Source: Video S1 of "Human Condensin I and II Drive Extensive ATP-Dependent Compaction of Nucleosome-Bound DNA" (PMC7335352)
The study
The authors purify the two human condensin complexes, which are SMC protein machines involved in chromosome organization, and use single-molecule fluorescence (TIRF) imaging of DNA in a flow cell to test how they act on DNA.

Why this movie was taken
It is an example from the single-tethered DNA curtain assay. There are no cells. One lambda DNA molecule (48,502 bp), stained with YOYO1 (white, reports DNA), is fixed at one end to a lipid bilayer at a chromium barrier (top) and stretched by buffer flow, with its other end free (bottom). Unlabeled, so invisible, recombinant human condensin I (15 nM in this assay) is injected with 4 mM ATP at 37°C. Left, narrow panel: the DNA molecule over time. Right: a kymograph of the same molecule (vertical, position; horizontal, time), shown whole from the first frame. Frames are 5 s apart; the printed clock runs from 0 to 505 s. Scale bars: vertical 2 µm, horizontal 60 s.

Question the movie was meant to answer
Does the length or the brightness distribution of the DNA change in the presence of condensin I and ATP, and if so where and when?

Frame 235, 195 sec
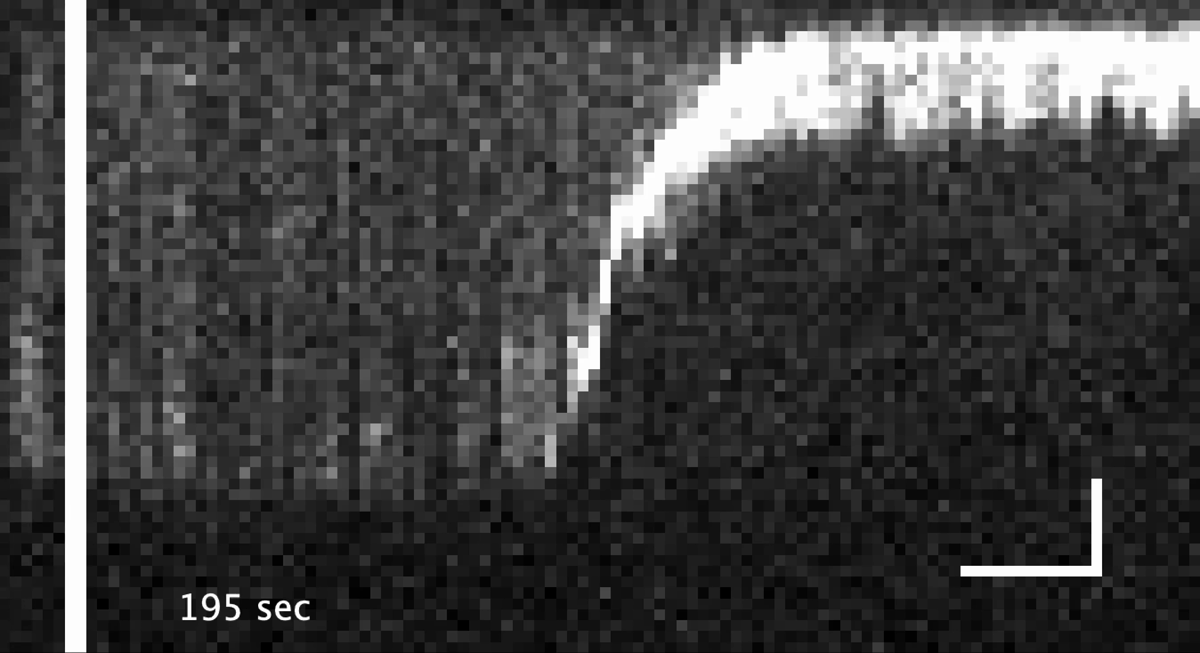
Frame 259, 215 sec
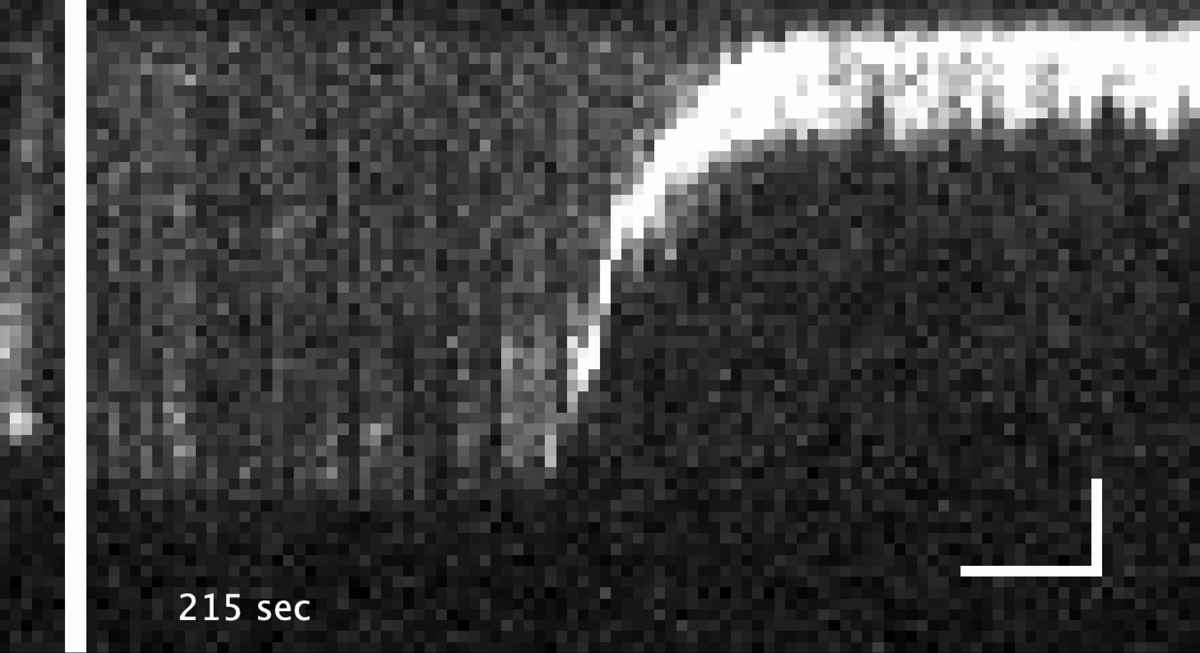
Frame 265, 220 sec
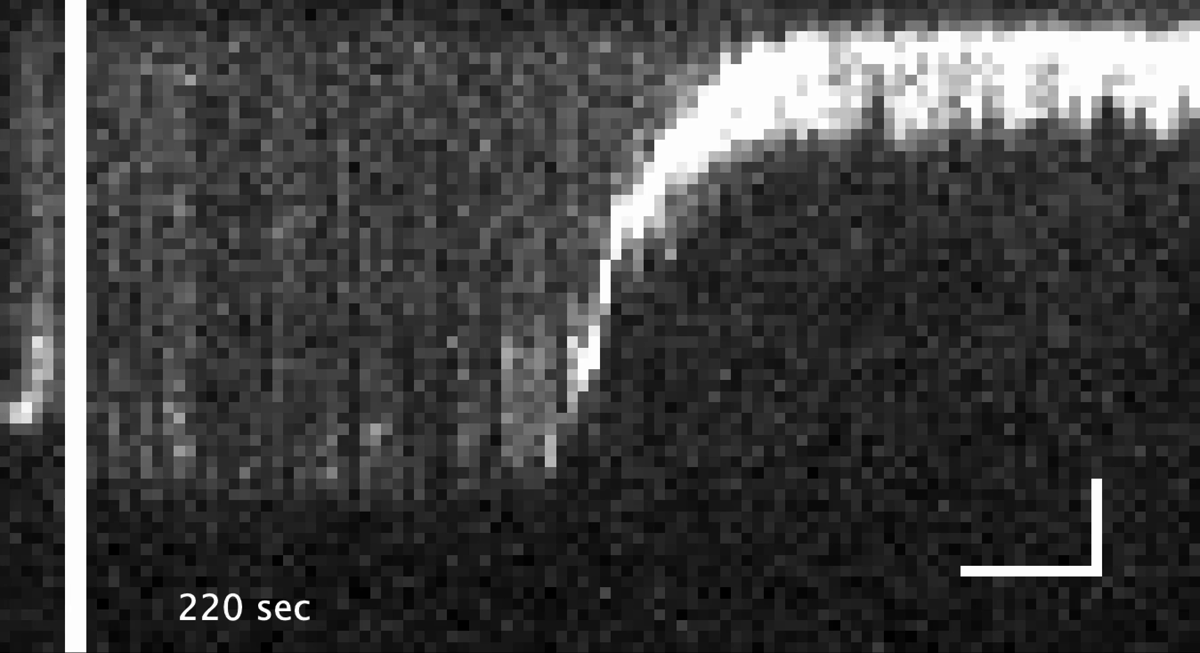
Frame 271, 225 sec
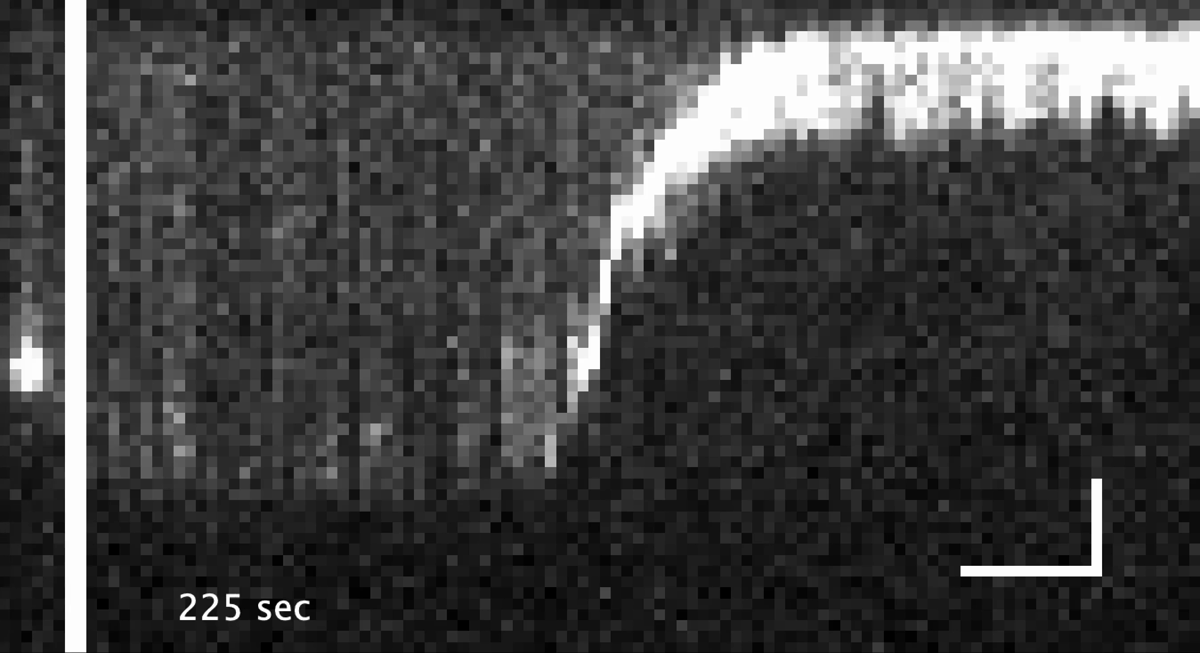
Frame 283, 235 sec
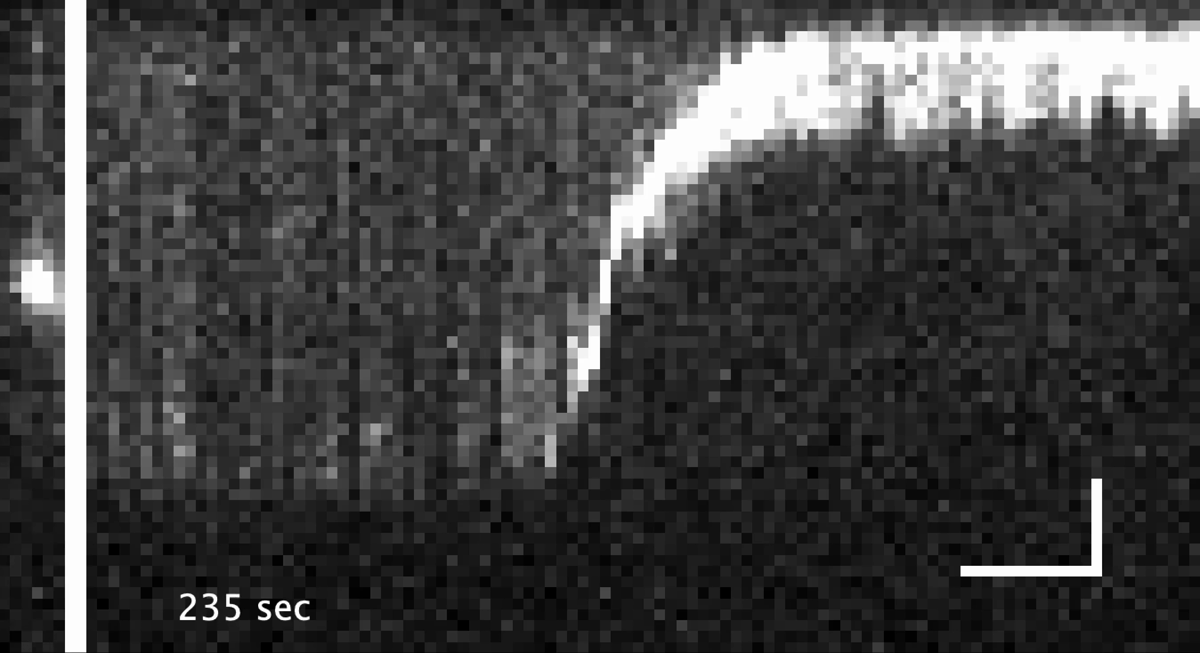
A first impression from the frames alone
Compaction starts as two dense patches that close on each other and fuse before the cluster moves toward the anchor. Frames: at 215 s a compact tip spot and a looser patch ~2 µm closer to the tether are both bright. By 220 s they are ~1 µm apart and joined in a hooked shape, and by 225 s there is one body whose inner edge has hardly moved. Inference: two loop-forming or bridging sites may gather the DNA between them first, and only the merged body then takes up tether-side DNA. One complex reeling in the slack free end toward an inner base would look the same, with the tip being the coiled free end. That second reading needs only one engaged site and predicts early asymmetric uptake from the low-tension side.

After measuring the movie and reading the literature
DNA bunches near free end before being reeled
In one DNA molecule, one image taken just before shortening shows a bright tip and a hazier bright stretch that become one spot within 10 seconds; whether two protein sites are involved is untested, and one site gathering slack DNA explains it as well.

Whether condensin I began from two places or one cannot be decided here: condensin is invisible, the free end is unmarked and samples are 5 s apart. What follows is DNA only, from one onset in one molecule.

The image described is partly there. At 215 s the DNA has a tip maximum and a broader one about 1.8 µm nearer the tether; the dip between them exceeds row noise. At 220 s there is one hooked arm and at 225 s one compact body. Distal light stays near constant, as if the same DNA were gathered. The inner edge shifts slightly outward, stalls from 220 to 230 s, then runs to the tether. The slack end goes first.

The pair is one exposure of 50, and none of 38 earlier samples shows it, though the test recovers every injected pair. In that exposure the DNA had swayed farthest sideways, so part is probably cropped, and row fits leave a shallower dip. The inner patch is diffuse and not new: the distal third brightened at 190-205 s, well above its earlier range, and faded at 210 s. A stable second cluster should not fade; slack DNA near the surface, or an early reversible loop, could.

Recurrence is not settled. Two onsets of condensin II on naked DNA have no two-peak sample in the preceding six. Two onsets of condensin I on nucleosomal DNA have one each, no more than background, with weaker detection. Two onsets of condensin II on nucleosomal DNA have two and three, above background, which speaks against my reading. By eye a single spot dominates, and no fusion was followed.

The paper supplies much of the ordinary account: 335 of 345 condensin I initiations are at the free end, attributed to low tension, and 21 of 29 events show one bleaching step, though 8 show two. Distal flicker without compaction appears with ATPγS and the condensin I ATPase mutant. Figure 3B appears to be this molecule; Figure 7A shows the nucleosome movies without comment on such pairs. Nearest in print is bacterial SMC, whose visible clusters draw together and can merge as flow-stretched DNA shortens.

I favour one engaged site taking up low-tension DNA first, about 65%; chain motion with later engagement about 20%; two fusing sites about 15%. These are judgements, not measurements. The 25 s of reversible distal brightening is the feature most worth pursuing, with labelled condensin at sub-second sampling.

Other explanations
Two engaged sites that fuse, about 15%. For: two maxima at 215 s, near-constant distal light during merging, 8/29 two-step events, mmc9 enrichment. Against: one exposure; inner patch diffuse and faded at 210 s; 0/12 samples before two mmc3 onsets and background rate in mmc8. Untested: any protein at either patch.
Chain motion or height change in the TIRF field, with condensin acting only from 215-220 s, about 20%. For: tip flickers earlier here (40, 130, 175 s) and in ATPγS and condensin I Q-loop kymographs; two-peak frames without compaction in mmc8 (17/83); fluctuations of tethered DNA are known. Against: no earlier counterpart of the 190-205 s brightening in this molecule.
Sideways sway and crop: contributes to the 215 s gap but a weaker dip survives.
Splices or repeated frames: excluded.

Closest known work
Nearest: PMC4725763 (opened, passages): B. subtilis SMC on flow-stretched lambda DNA; labelled clusters draw together and can merge as DNA shortens; bridging proteins compact from the low-tension free end. Differs: bacterial SMC at 120 nM, weakly ATP dependent, protein visible.
PMC7335352 (source, opened): same assay, free-end initiation, one punctum.
PMC13539107 (opened, passages): neighbouring SMC-DNA condensates coalesce for four complexes (yeast condensins, fission yeast and human cohesin), ATP independent; not human condensin I.
PMC7875533 (opened, passages): yeast cohesin-DNA clusters fuse.
PMC12377632 (opened, passages): fluctuations and cited cyclic motion of flow-stretched lambda DNA.
Left as new: only that a pair of DNA-dense patches may precede shortening by human condensin I, seen once and without protein signal.

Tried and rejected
Splicing: excluded. Noise alone: rejected. Crop loss as the whole cause: not enough. Doubled strand over the distal third at 190-205 s as sole cause: not supported, since the tip moved back only a few rows while light along the whole molecule rose. My first statement that nothing recurs in other movies: withdrawn; by eye one spot dominates, but the calibrated test finds excess two-peak samples before mmc9 onsets. Caveats there: samples 82-85 already have a tip spot on partly bright DNA after an earlier event, and two of the three background hits (65, 68) are also in the first onset window, so the excess is if anything understated. Onset samples were chosen by eye. Kilobases per patch: not attempted, because of saturation and changing excitation.

